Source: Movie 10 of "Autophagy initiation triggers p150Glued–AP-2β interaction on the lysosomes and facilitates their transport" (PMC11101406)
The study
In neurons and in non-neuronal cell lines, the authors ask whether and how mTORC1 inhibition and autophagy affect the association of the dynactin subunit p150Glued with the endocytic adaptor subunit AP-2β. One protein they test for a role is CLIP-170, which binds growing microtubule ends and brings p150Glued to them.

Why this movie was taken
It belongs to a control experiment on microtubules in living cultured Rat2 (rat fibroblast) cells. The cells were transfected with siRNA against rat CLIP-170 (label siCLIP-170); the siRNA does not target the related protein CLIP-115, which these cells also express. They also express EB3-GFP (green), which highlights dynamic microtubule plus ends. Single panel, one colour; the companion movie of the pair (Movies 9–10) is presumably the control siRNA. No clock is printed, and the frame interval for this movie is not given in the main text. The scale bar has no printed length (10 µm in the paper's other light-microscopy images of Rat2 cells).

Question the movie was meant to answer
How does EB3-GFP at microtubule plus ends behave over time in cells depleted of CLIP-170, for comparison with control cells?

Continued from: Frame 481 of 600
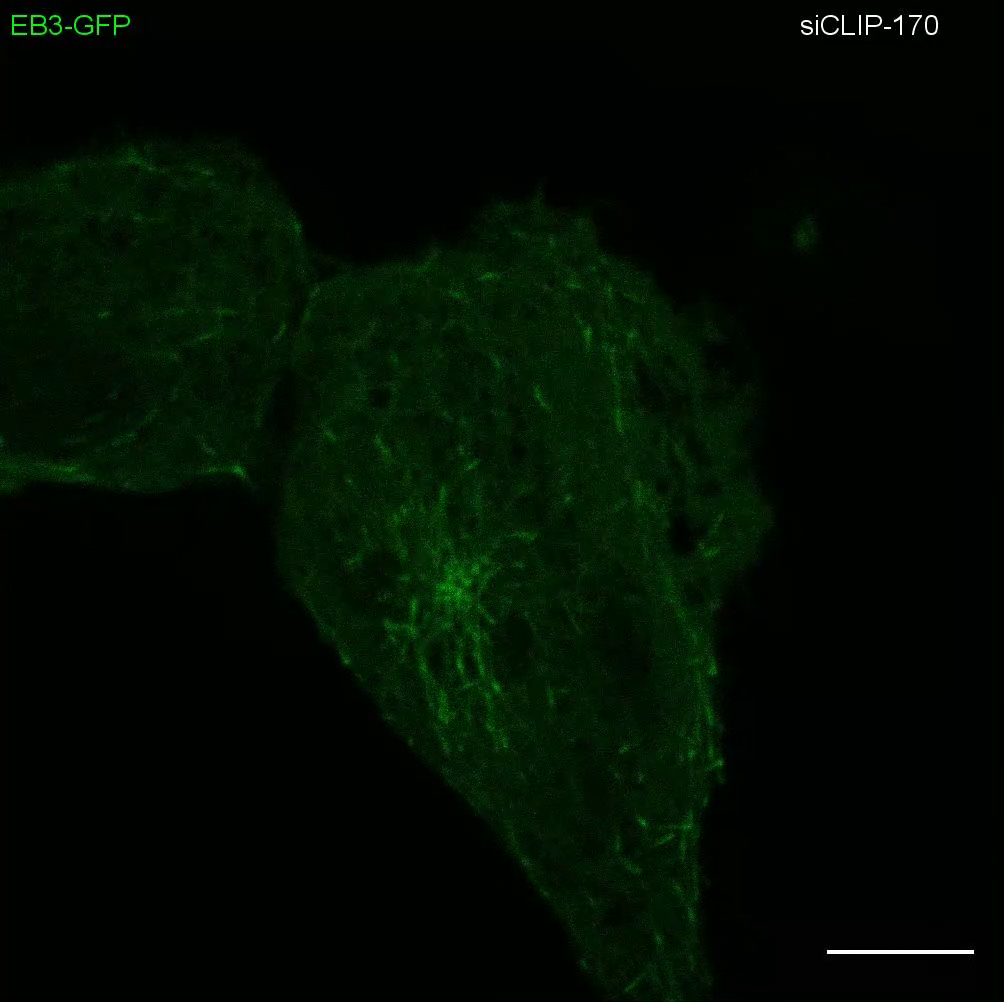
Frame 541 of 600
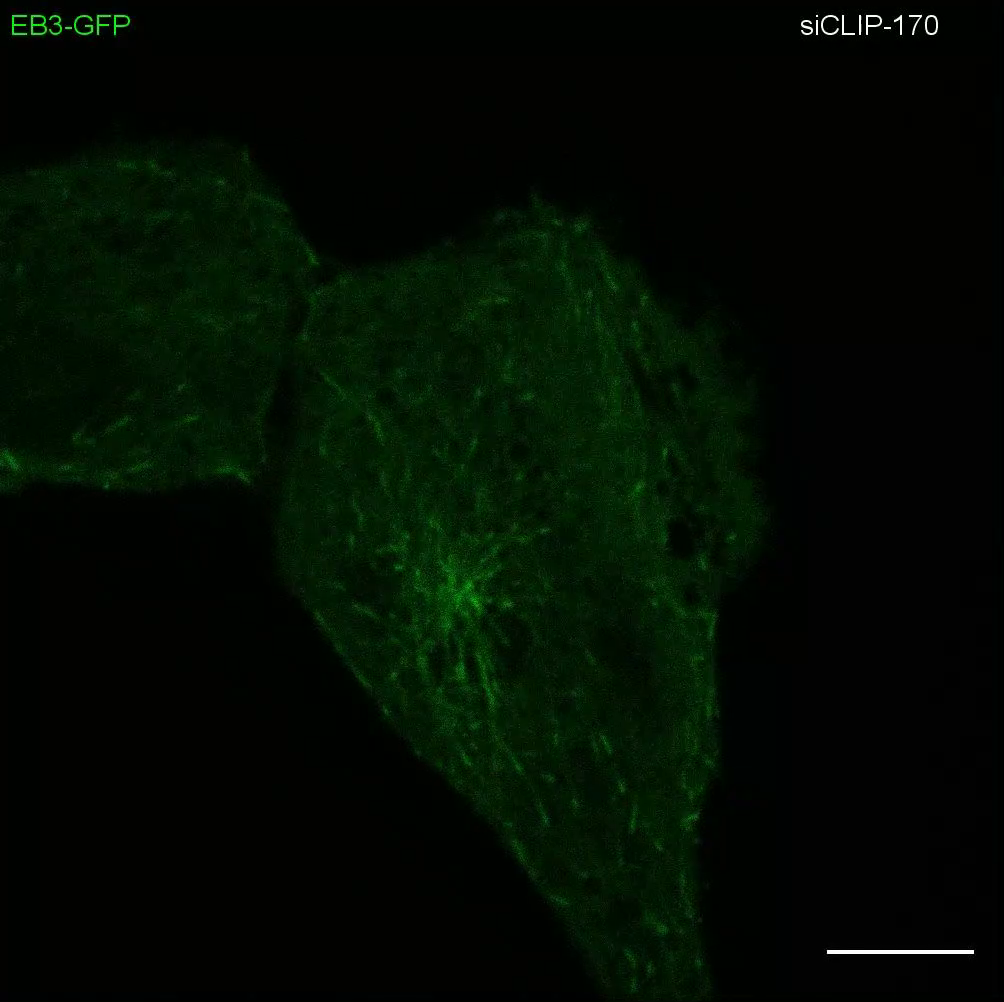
Microtubules in these siCLIP-170 cells send new tips through the aster along shared paths. The separate curved piece on the far-margin side is joined to the probable centrosome by a continuous EB3 arm around mid-interval, then the arm breaks into shorter streaks again. Its outer end reaches only slightly farther, so successive tips filling one path explain it better than one microtubule elongating. The branched cluster toward the neighbour disperses into separate streaks, supporting my reading of crossing microtubules.

Toward the taper, crowded spokes thin out by the end, while a fainter line extends about 6 µm beyond their earlier ends (if the bar is 10 µm). Comets scattered beyond it show growth well away from the focus. At the far margin, EB3 marks a path that meets the edge and turns along it, consistent with cortical guidance.

In the neighbour, the corner beside the contact stays labelled, by repeated arrivals or a slow tip. EB3 loading remains strong; growth rates still need the control.

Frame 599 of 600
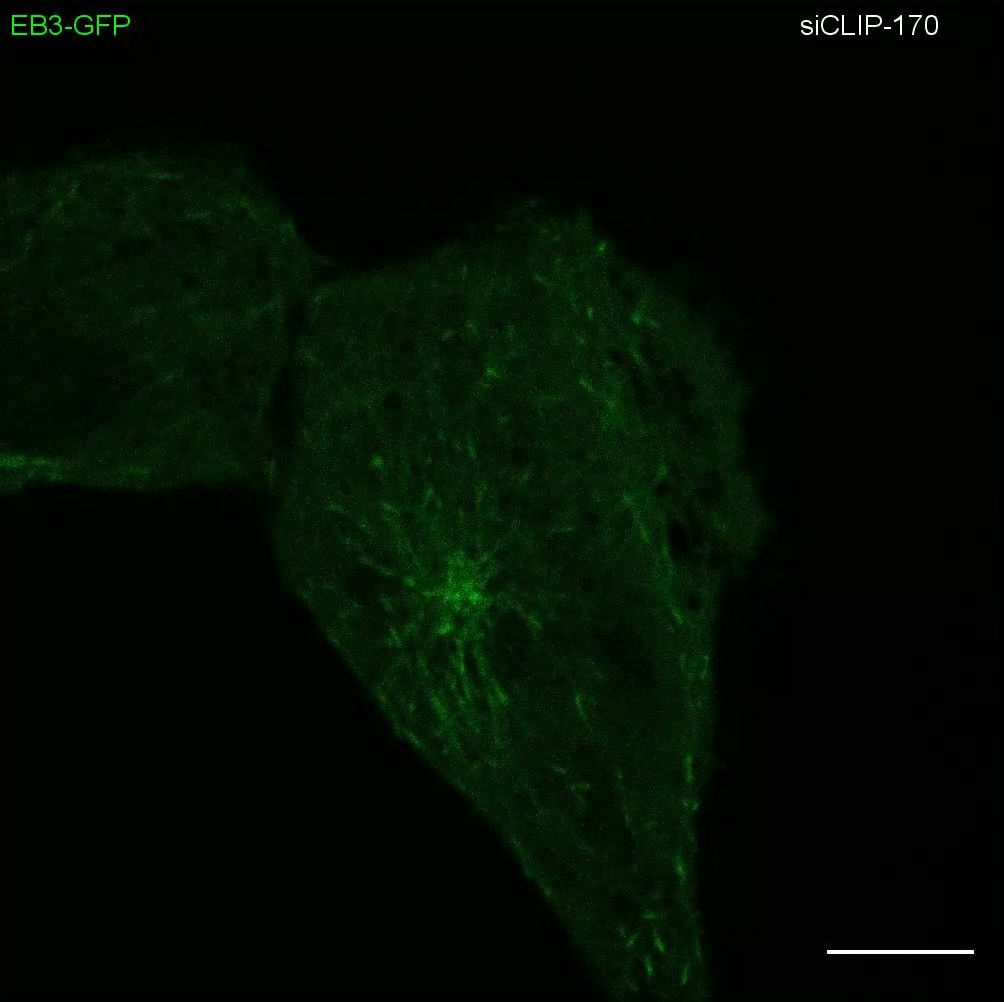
Microtubules in these siCLIP-170 cells end the movie still renewing the aster around the same probable centrosome. The oblique arm on its nuclear side breaks up by about mid-interval, while rays toward the neighbour become more extended and spokes toward the taper stay dense. Late on, a short streak curves around the rim of a comet-poor patch about 3 µm wide (if the bar is 10 µm), immediately beside the focus. This is not the larger region farther out where tips turned earlier, so separate obstacles, probably organelles, can bend new growth. Streaks passing above or below the patch would look much the same.

At the far margin, EB3 streaks appear beside the dark, EB3-excluding areas, then shift little, so they give no growth rate. In the neighbour, oblique streaks near the lower margin lengthen toward the contact, then fade. The corner also loses its EB3, which favours transient arrivals over lasting anchorage there.

Across the movie, EB3 keeps loading onto tips, as expected if it binds upstream of CLIP-170. Normal growth speed or rescue remains undemonstrated without the control and confirmed depletion, and CLIP-115 could compensate.

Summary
Microtubules grow by adding GTP-tubulin at their plus ends, and in other work EB3 binds that fresh lattice and leaves as it matures (PMC7018511). EB3-GFP comets therefore mark growing tips. In these two siCLIP-170 Rat2 fibroblasts, tips keep growing throughout the 600 frames (no clock). One aster, probably centred on the centrosome, holds its position from frame 1 to frame 599 while its rays are replaced; about three quarters of the straight-moving tips in the main cell grow away from it. Between frames 91 and 171, one tip advances about 5.5 µm (if the bar is 10 µm), slows for about a dozen frames without losing its cap, resumes, then dims. Others stop, lose EB3 or leave focus.

Tips bend along the cell margins (frames 45–91 and 481–541) and around two separate comet-poor regions (frames 231–261 and 599), so cortex and obstacles probably steer them. Streaks that seem fixed mostly break into separate pieces or fade, favouring successive tips on shared paths, although some lattice-bound EB3 remains possible. By frame 599, comets are dimmer and those along the margins sparser, as also happens in the companion siCTRL movie, so CLIP-170 loss need not be the cause.

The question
The movie answers the question partly. After siCLIP-170, EB3-GFP forms moving comets at growing plus ends, and new ones appear to the end (frames 1, 91, 231, 385 and 599). The siCTRL cell looks alike: comets radiate from a focus and run along the margins. This agrees with EB3 binding tips upstream of CLIP-170, so plus-end growth is not grossly lost. Equal dynamics are not shown. If both movies share one frame interval and scale, tracked tips advance a median of about 0.048 µm per frame after siCLIP-170 and 0.058 in the control, but with one field each this could be cell-to-cell variation. Depletion is not measured, and rescue, the step CLIPs are known to promote, is not resolved because shrinking microtubules are unlabelled. CLIP-115 or residual CLIP-170 could compensate. In COS7 cells, even strong p150Glued depletion left EB3-GFP comet behaviour unchanged (PMC3712912).

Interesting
First, comet density along the margins falls by about a third in both movies while density deeper in the cells changes little. This argues against reduced rescue in the knockdown as the reason; dimming or focus drift, which would hide faint peripheral comets, is likelier. The slightly slower advance is a better candidate for a CLIP-170 effect, with low confidence. Many timed control, knockdown and CLIP-170-rescued cells, with a tubulin label to score rescue, would test it.

Second, tips repeatedly follow the same paths, such as the bent ray that keeps its kink for much of frames 261–345. Growth along older microtubules is moderately likely. Imaging EB3 with a tubulin label would separate guidance from lattice binding.

Third, the upper part of the main cell's far edge spreads by about 1.5–4 µm between frames 1 and 385, into a rim with few comets, while the edge nearer the taper stays near its start. EB3-excluding dark areas persist behind the rim. Spreading is fairly clear; actin-driven protrusion, with vacuoles, macropinosomes or gaps in the lamella as the dark areas, is a guess. LifeAct, a membrane dye and fluorescent dextran uptake would distinguish these.

